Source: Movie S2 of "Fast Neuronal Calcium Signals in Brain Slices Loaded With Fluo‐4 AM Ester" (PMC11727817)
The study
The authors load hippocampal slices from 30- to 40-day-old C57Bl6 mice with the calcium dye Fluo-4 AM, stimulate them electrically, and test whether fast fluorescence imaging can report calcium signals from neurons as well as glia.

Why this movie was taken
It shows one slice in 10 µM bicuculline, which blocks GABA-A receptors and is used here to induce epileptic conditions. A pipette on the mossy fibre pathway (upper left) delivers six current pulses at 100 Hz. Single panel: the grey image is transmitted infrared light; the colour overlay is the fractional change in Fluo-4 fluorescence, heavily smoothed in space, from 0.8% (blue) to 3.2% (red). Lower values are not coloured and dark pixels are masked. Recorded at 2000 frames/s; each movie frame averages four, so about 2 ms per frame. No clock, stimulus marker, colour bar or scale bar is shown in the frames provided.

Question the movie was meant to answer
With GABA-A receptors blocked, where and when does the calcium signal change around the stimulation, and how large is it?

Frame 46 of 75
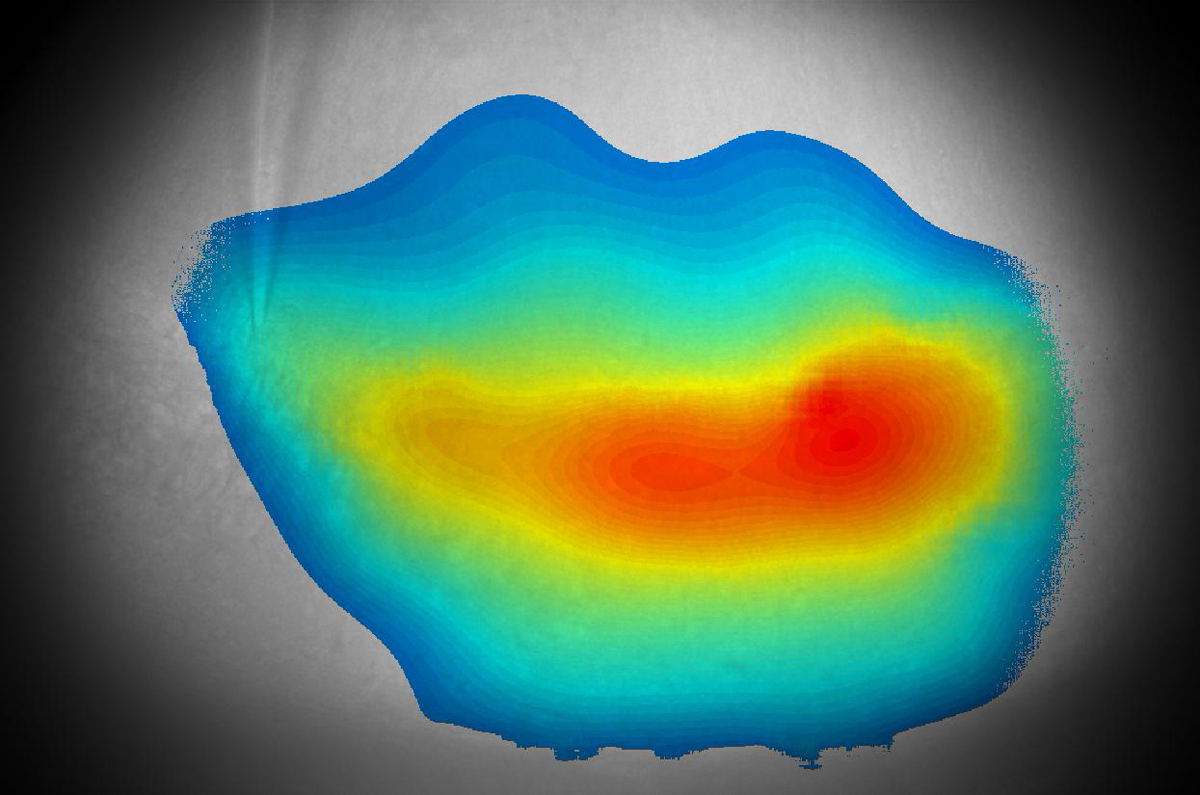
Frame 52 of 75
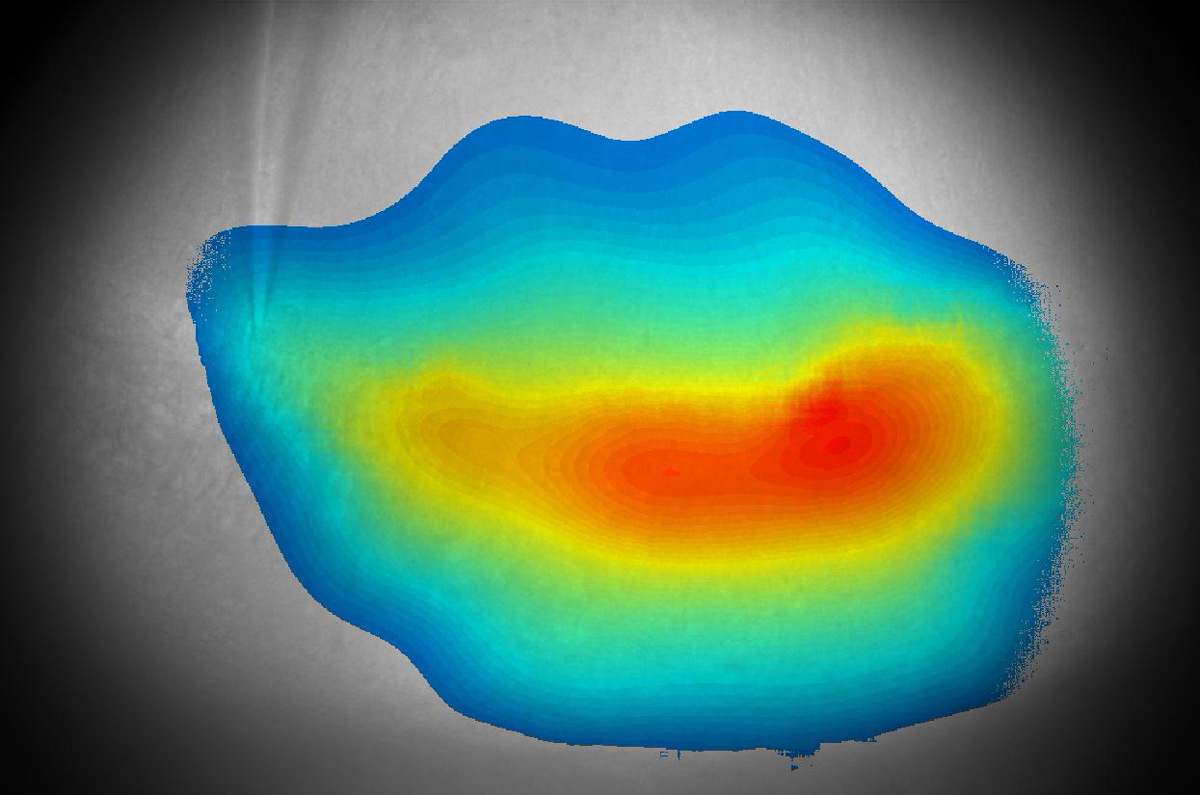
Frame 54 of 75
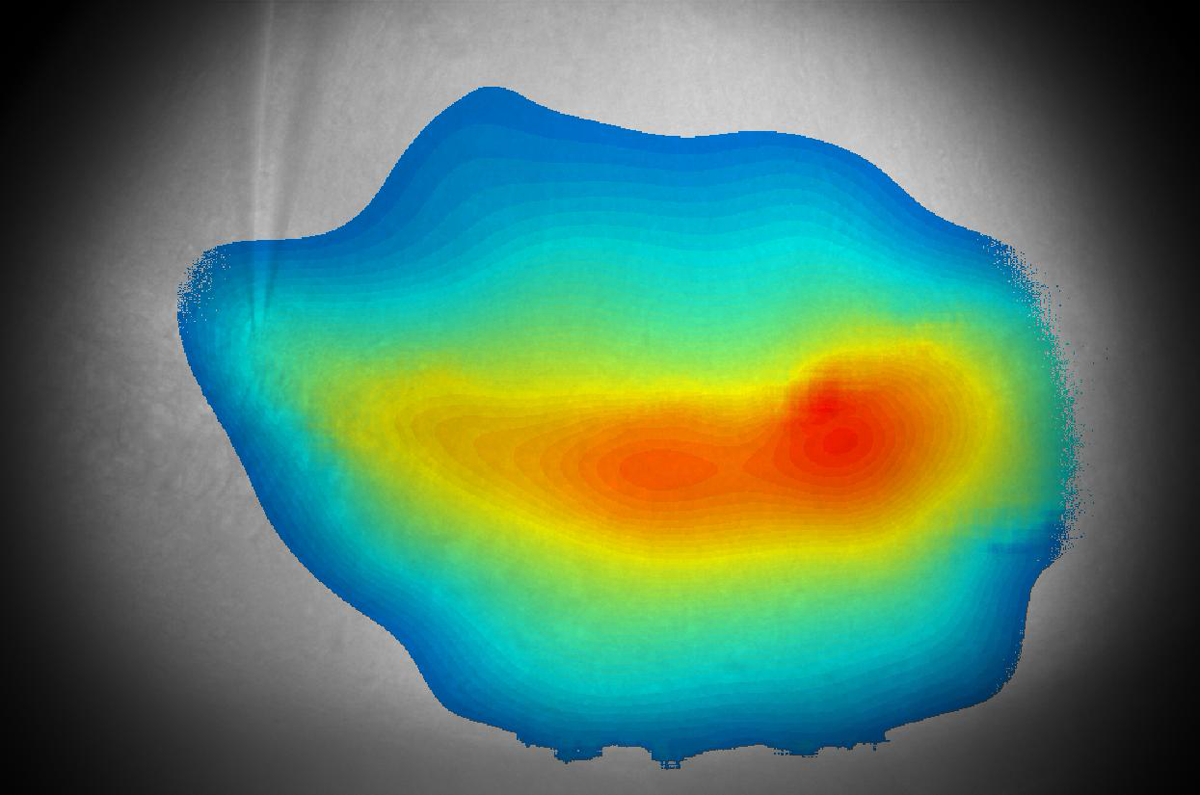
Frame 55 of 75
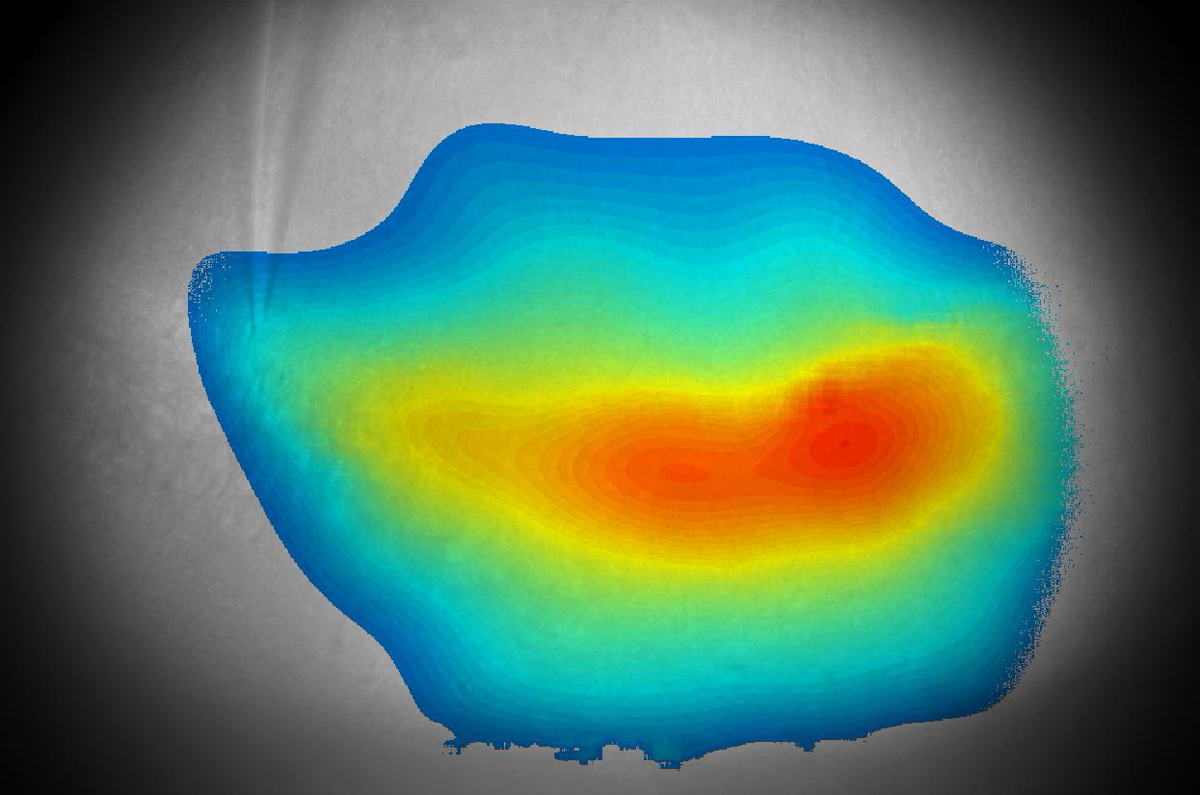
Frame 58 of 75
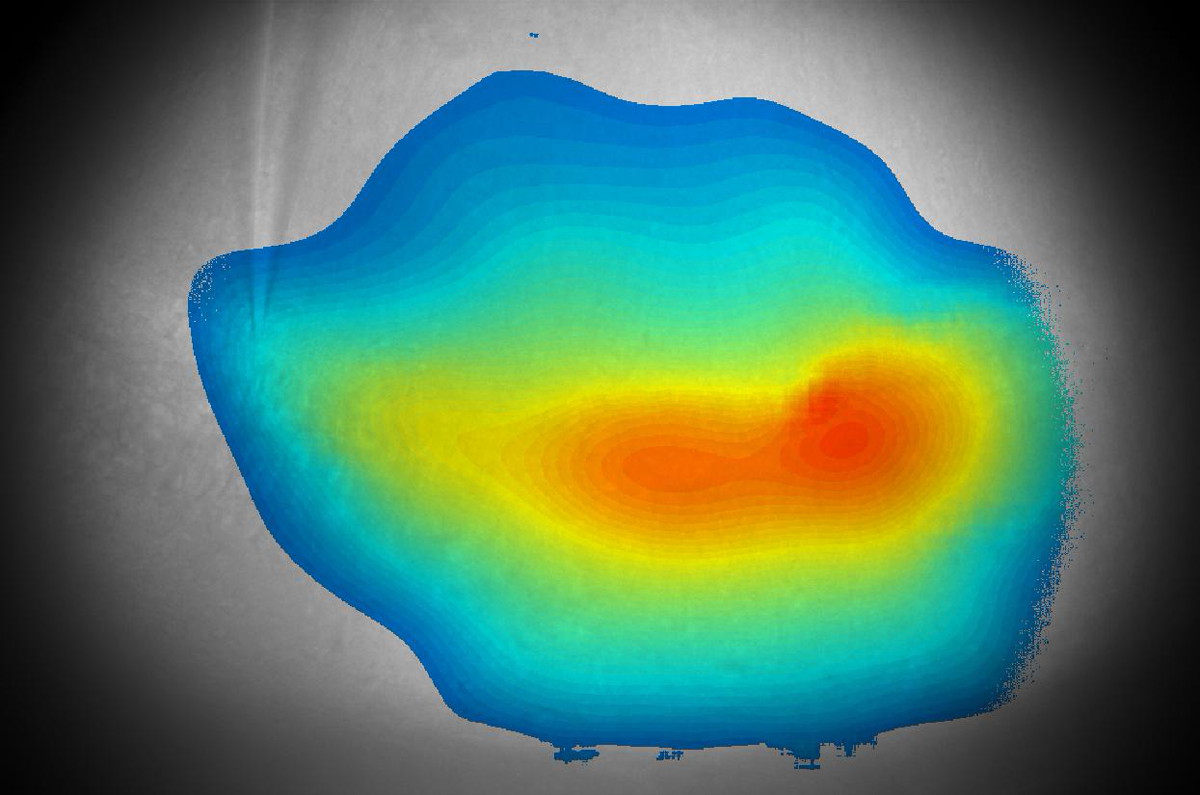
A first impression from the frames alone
One flank keeps or gains calcium signal while the core declines. Frames: the responding area on the pipette-shaft side keeps extending until about frame 58 and stays wide to the end. Its level ends slightly above its value at the time of the core peak, while both foci lose about 15%. The smooth lower-left boundary does not extend in the same way. Inference: fixed optical blur of the core would make the flank fall with the core, so this looks like a separate slower component, such as distal dendrites, axon terminals, or an early glial signal. A glial onset this early would be unusual. Baseline drift remains a strong alternative because the flank is close to threshold.

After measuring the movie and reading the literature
One flank stays bright while the core fades
In one hippocampal slice with inhibition blocked, calcium-dye signal beside the cell layer on one side crept up 4-12% after the stimulus train while the centre fell 11-13%; a slow signal in the dendrite layer or an uncorrected recording drift could both cause it.

The test that would decide this, unstimulated sweeps and raw trials from the same slice, could not be run, and no second bicuculline movie exists. The pattern is seen in 1 of 1 bicuculline movie and in 0 of 2 other movies (one of which is not a fair test).

With GABA-A inhibition blocked, six mossy-fibre pulses light a strip along the cell layer from CA3 to CA1. The first reader saw the pipette-shaft side, which by position is probably stratum radiatum, hold or gain signal while the strip faded. The pixels agree. From frames 44-48 to 66-75 the two foci fall to 0.87-0.89, three zones on the shaft side rise to 1.04, 1.09 and 1.12, and the opposite flank, probably stratum oriens, ends at 0.96-0.97. The far left of the shaft side falls to 0.92, so the gain is limited to the CA1 part.

One time course, scaled, does not describe the shaft side, and simulated filtering leaves both flanks nearly proportional to the core. Simple blur is therefore not enough. That part of the reader's inference holds.

The cause is open. A map of the extra component is arranged by layer: large on the shaft side, smaller in a band on the other side, and its border mostly follows the bend of the strip. This favours tissue over a simple image-wide drift and moved me away from calling it an artefact. Several results go the other way. A straight ramp fits slightly better than a response-driven slow term, and the preferred start precedes the first pulse, though with wide limits. The far gain is a flat shelf near 0.10%. Bleaching was corrected with a separate trial, and bleaching might differ by layer. Fig 3a has specks above threshold at the top edge just after the first pulse. Against drift, quiet traces from other slices are flat.

The literature does not rescue the biological reading. Sustained radiatum depolarization after GABA-A block is known, but CA1 tuft and shaft calcium decays faster than somatic calcium, and the radiatum site in the paper's plotted bicuculline slice falls together with oriens. Glia and intrinsic optical change fit timing or location less well.

The paper shows the wide flank in Fig 3a but does not discuss it. I put a slow neuronal component at about 45% and residual drift at about 38%, too close to call. Layer identity, cell type and mechanism are untested.

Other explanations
1. Residual baseline drift after bleach correction, about 38%. For: ramp shape and early preferred start; correction subtracts a separate trial; Fig 3a frame 2 has above-threshold specks at the top edge; bleaching could itself differ by layer (inference). Against: the ramp implies about 0.5% by frame 75, while quiet or TTX traces in Figs 2b and 3c (other slices) are nearly flat; the map is layered.
2. Intrinsic optical or autofluorescence change, about 10%. For: starts at stimulus onset, grows with picrotoxin, peak 2.5 s. Against: strongest at cell layer and proximal radiatum, falling about 24% per 100 um distally.
3. Early glial calcium, about 4%. The source places glial waves at hundreds of ms to seconds; the divergence begins near frame 48, about 60 ms after the first pulse.
4. Blur or display filtering alone, about 3%. A simplified simulated filter chain kept both flanks nearly proportional (0.845-0.858 v core 0.866).

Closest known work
PMC4374834 (opened, passages; nearest): dye-loaded CA1 in 4-AP; calcium decay differs by layer. Same: layer-dependent decay. Differs: tuft 119, basal 89, shaft 158, soma 481 ms, the opposite order; spontaneous events.
PMC11727817 (source, opened): same data, no flank comparison.
PMC10481167 (opened, passages): picrotoxin/gabazine raise sustained voltage signal in radiatum; voltage, not calcium.
PMC3585794 (opened, passages): slow intrinsic optical signal, enhanced by picrotoxin; strongest near the cell layer.
PMC9718353 (opened, passages): synaptic spine calcium decays slightly slower than bAP calcium; single cells.
PMC13167447 (opened, passages): same recording style; Fluo-4 rundown over minutes.
Left as new, if real: calcium on the radiatum side still rising about 50 ms after divergence while the cell layer decays, under GABA-A block.

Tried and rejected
Single scaled time course: rejected. Scale plus constant: little better in the two nearer zones, partial in the far zone (0.062). Low-pass core only: worse (0.049-0.067). Blur/filter simulation: no one-sided gain. Ramp start as drift test: leans pre-stimulus, bootstrap limits wide, two zones barely distinguish stimulus start; not decisive. Side-to-side ratio flat until frame 44: looks stimulus-linked, but a linear ramp on a rising core predicts nearly the same (worked by hand from a check coefficients), so not decisive. My earlier idea of one image-wide tilt: the ramp map went against it, so I no longer call the finding an artefact. 4-AP top patch as a repeat: withdrawn. Movement/focus: grey image is a still, untestable. Pre-stimulus baseline: hidden below threshold. No direct literature match.

